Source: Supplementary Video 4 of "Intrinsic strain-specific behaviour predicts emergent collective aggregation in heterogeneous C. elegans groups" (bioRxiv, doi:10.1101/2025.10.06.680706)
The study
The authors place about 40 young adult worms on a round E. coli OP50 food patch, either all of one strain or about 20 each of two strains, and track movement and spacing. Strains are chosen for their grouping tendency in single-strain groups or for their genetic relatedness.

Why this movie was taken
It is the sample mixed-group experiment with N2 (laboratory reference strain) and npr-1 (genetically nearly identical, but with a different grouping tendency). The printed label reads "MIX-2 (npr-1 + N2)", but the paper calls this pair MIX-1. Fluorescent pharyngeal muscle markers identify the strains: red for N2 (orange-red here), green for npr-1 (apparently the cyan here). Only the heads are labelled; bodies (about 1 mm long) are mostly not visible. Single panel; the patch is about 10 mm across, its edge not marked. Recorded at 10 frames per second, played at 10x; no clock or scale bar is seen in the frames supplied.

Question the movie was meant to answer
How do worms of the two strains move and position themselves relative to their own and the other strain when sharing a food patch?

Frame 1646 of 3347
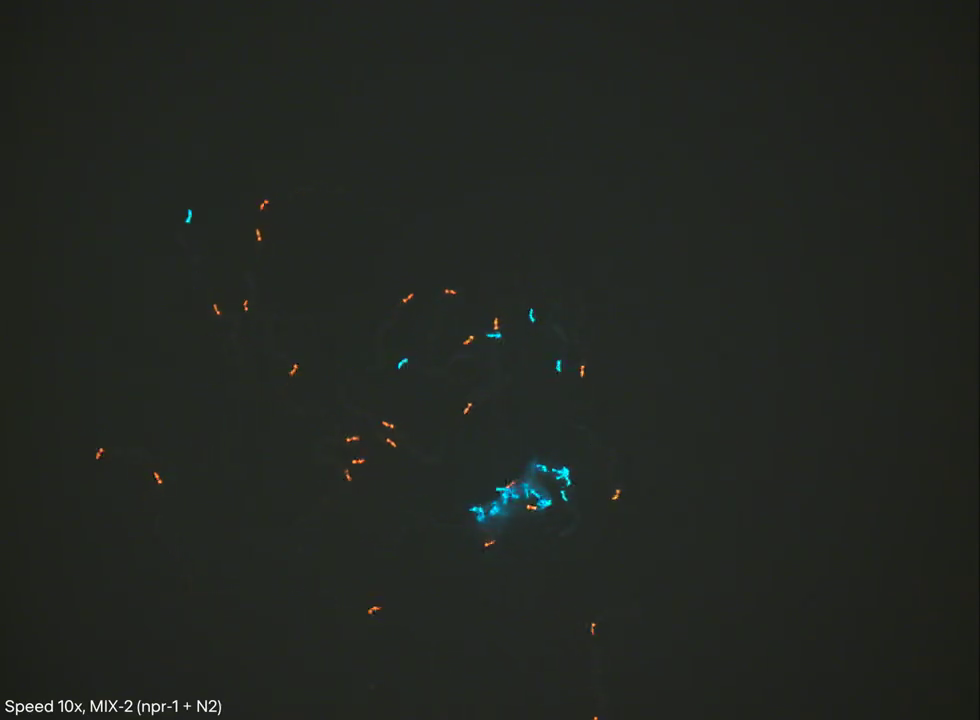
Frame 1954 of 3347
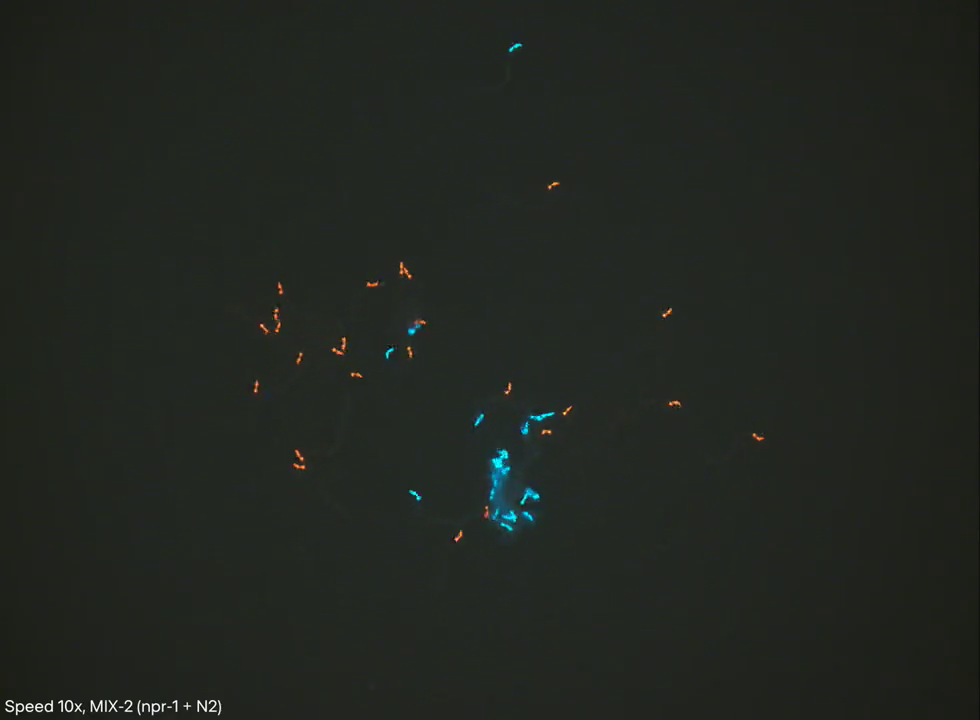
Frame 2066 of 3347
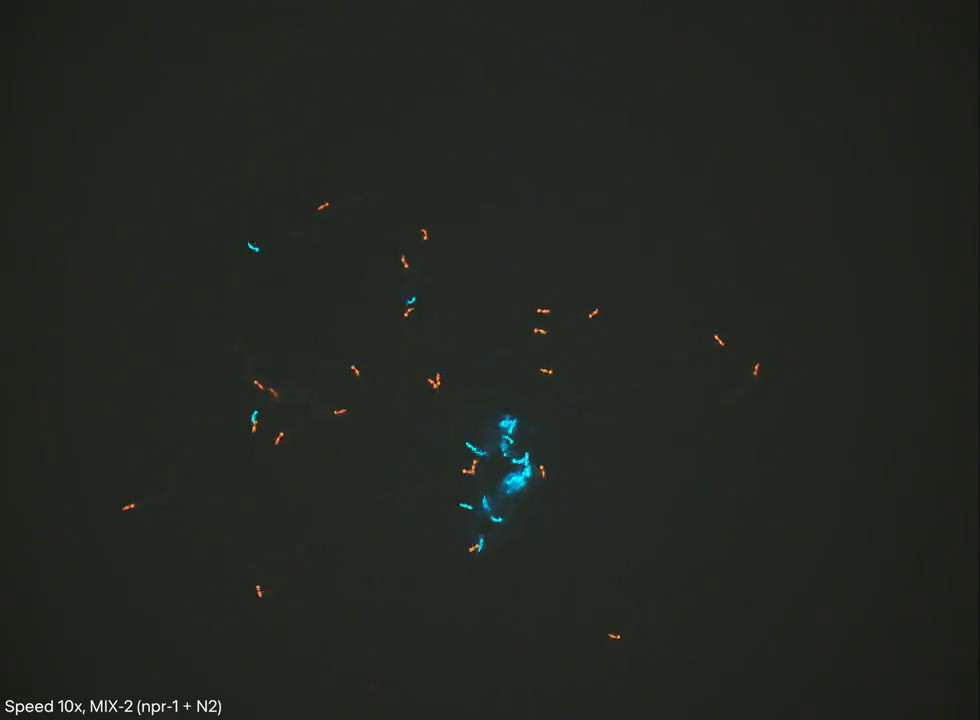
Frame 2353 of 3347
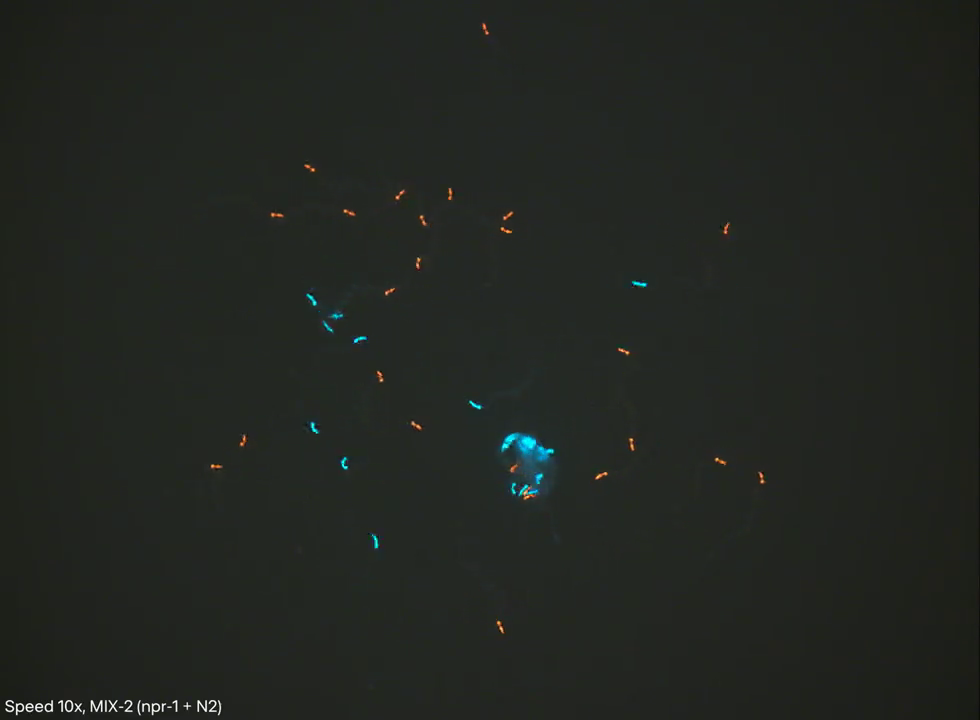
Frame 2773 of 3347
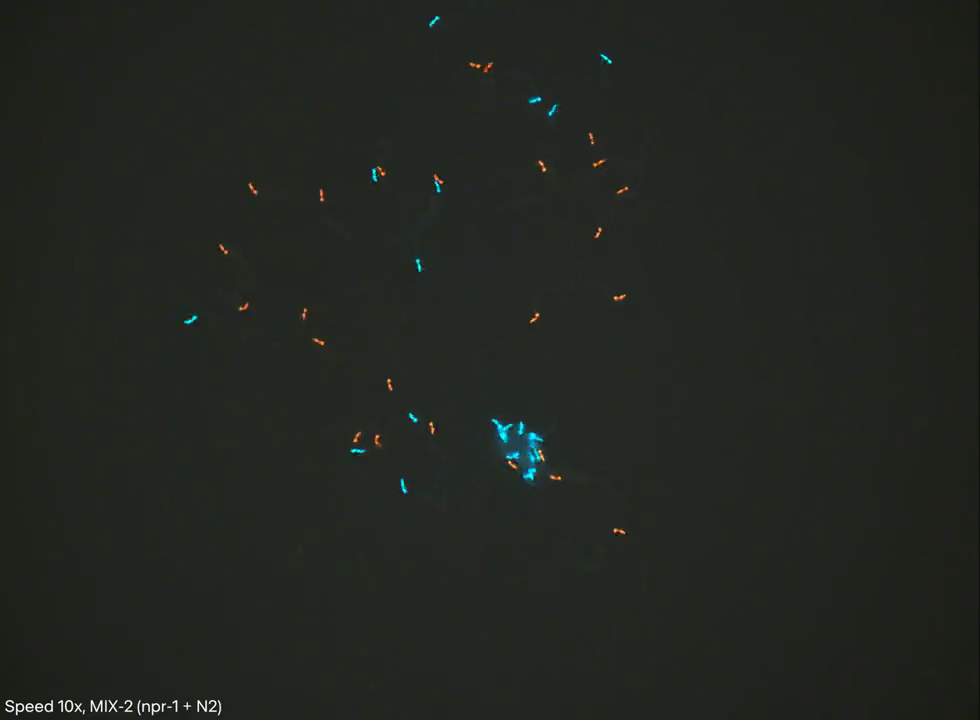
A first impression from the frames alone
The persistent npr-1 clump creeps in the same direction as the dispersed population, but more slowly. The clump is described as staying in one area, but across the samples its centre moves gradually by several pharynx lengths toward the part of the lawn the dispersed N2 and npr-1 are entering. The dispersed worms shift much farther, so by the end the clump lies near the trailing margin of the population. A common direction at different speeds fits slow swarming out of grazed food (swarming linked to depletion is known for npr-1 groups), with scattered worms of both strains moving ahead of the clump. That the scattered worms lead, and that food is the cause, is inference.

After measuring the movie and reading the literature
Worm clump and scattered worms shift in steps
In one movie of two worm strains sharing a food patch, a clump of sociable worms crept less than one body length while the scattered worms moved about twice as far in roughly the same direction, but in separate steps with no consistent leader, and the cause was not tested.

Aggregating npr-1 worms form clumps on food that can slowly swarm across a lawn as it is grazed, while N2 worms spread out (PMC6522220). The first reader saw a clump and the scattered worms around it drift in one direction at different speeds, and suggested slow swarming with scattered worms ahead. This rests on one clump in one movie, and no food signal is visible, so its cause cannot be tested here.

The displacements are real. Fixed specks on the plate do not move, yet from frame 1646 the clump creeps about 75 px up the image and 35 px right, about 0.8 mm, and the glow of the clumped bodies agrees. Dispersed N2 and npr-1 shift about 170-185 px upward. Net direction matches within 2-4 degrees for N2 and 21-41 for free npr-1.

It is not one march at two speeds. N2 rose about 36 px before the clump moved. Clump and N2 then moved equally, about 45 px, while free npr-1 stayed. Next, N2 and free npr-1 shifted about 120 px each with the clump still; afterwards the clump crept 25 px on while the others moved back about 30 px. Increments of clump and N2 are uncorrelated at zero lag. There is no consistent leader. The clump did not become the rear by the end either: 12-23% of N2 lay below it at first and 7-13% at the end.

The N2 shift exceeds chance spreading in a simple model: 0 of 400 simulations in each of eight settings reached it. Worms entered a region little used before, which fits leaving grazed ground, but the authors call their conditions resource-rich. The clump's drift exceeds the average of 3 of 3 other clumps tracked as long, though one of those at times moved as far. In the same late windows 0 of 3 other clumps shared the direction of their dispersed worms; over whole lifetimes 2 of 4 came within 45 degrees, with moves of only about 20 px.

The best account, about 55%, is two loosely coupled processes: drift of a shrinking aggregate, perhaps early swarming, and stepwise relocation of free worms. A shared food gradient remains possible, about 25%. The paper's figures for this experiment show no positions over time. Swarming clumps are known; what remains new is the comparison with free worms of two strains. Positions from the seven MIX-1 replicates, ideally on fluorescent bacteria, would settle it.

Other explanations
R1. Shared response to grazed food, clump slower because density lowers npr-1 speed. For: net direction; one interval of equal movement; new region entered; swarming literature; density-slowed npr-1, Fig. 1c. Against: the clump stands still during the largest dispersed shift, and moves on while the others move back; other clumps do not match. About 25%.

R2. Clump drift is random wander that happens to match. For: the npr-1 + CB4856 clump reached 60 px over 1400 and 83 px over 1000 frames; the clump halves and changes shape. Against: steadier trend, net/path 0.36 against 0.03-0.22 where computed. About 50% for the clump part alone; it overlaps the best account.

R3. Passive spreading of N2 from an off-centre start. For: N2 started low, about y 480. Against: walker null, though that model simplifies persistence and the edge. About 8%.

R4. Clump follows N2. For: N2 rose about 36 px before the clump moved. Against: the clump did not follow the larger N2 shift by frame 2650. About 7%.

R5. N2 follow the clump. For: half-change at 2167-2215 for the clump, 2287-2323 for N2 in 9 of 9 settings. Against: the earlier N2 rise; lagged r of 0.59-0.76 but -0.86 at another lag, so a single event. About 5%.

R6. Drift or display artefact: excluded.

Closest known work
Nearest: PMC6522220 (Ding 2019, eLife; passages opened). Same: 40 npr-1 worms cluster, stay in place, then move as a persistent random walk, linked to food depletion; N2 disperse radially without collective movement. Differs: single strains; clumps cross the lawn, here under 1 mm. Left as new: positions of a clump and of dispersed worms of two strains compared over time, in one movie.

PMC7202895 (Demir 2020, eLife; passages opened): swarms of thousands consume bacteria across a lawn; oxygen mechanism; no such comparison in the passages returned.

PMC12665682 (2025 review; passages opened): calls swarming literature limited; no mixed swarm in the passages returned.

PMC12889462 and PMC13252393: abstract openings only, not opened. Five searches, openly licensed papers only.

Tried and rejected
Camera drift: rejected. Head-overlap bias: rejected, body glow agrees. Passive N2 relaxation: rejected within a simplified model. Zero-lag coupling: not found. My own first reading, that the clump simply moves before the scattered worms, is withdrawn: N2 had already risen about 36 px, and the two moved equally afterwards. The half-change time of free npr-1 is unusable: 1975-1999 or 2467-2491 depending on smoothing. Real time per frame unresolved, so no speeds per minute. A check stopped on an error and was completed in a check.

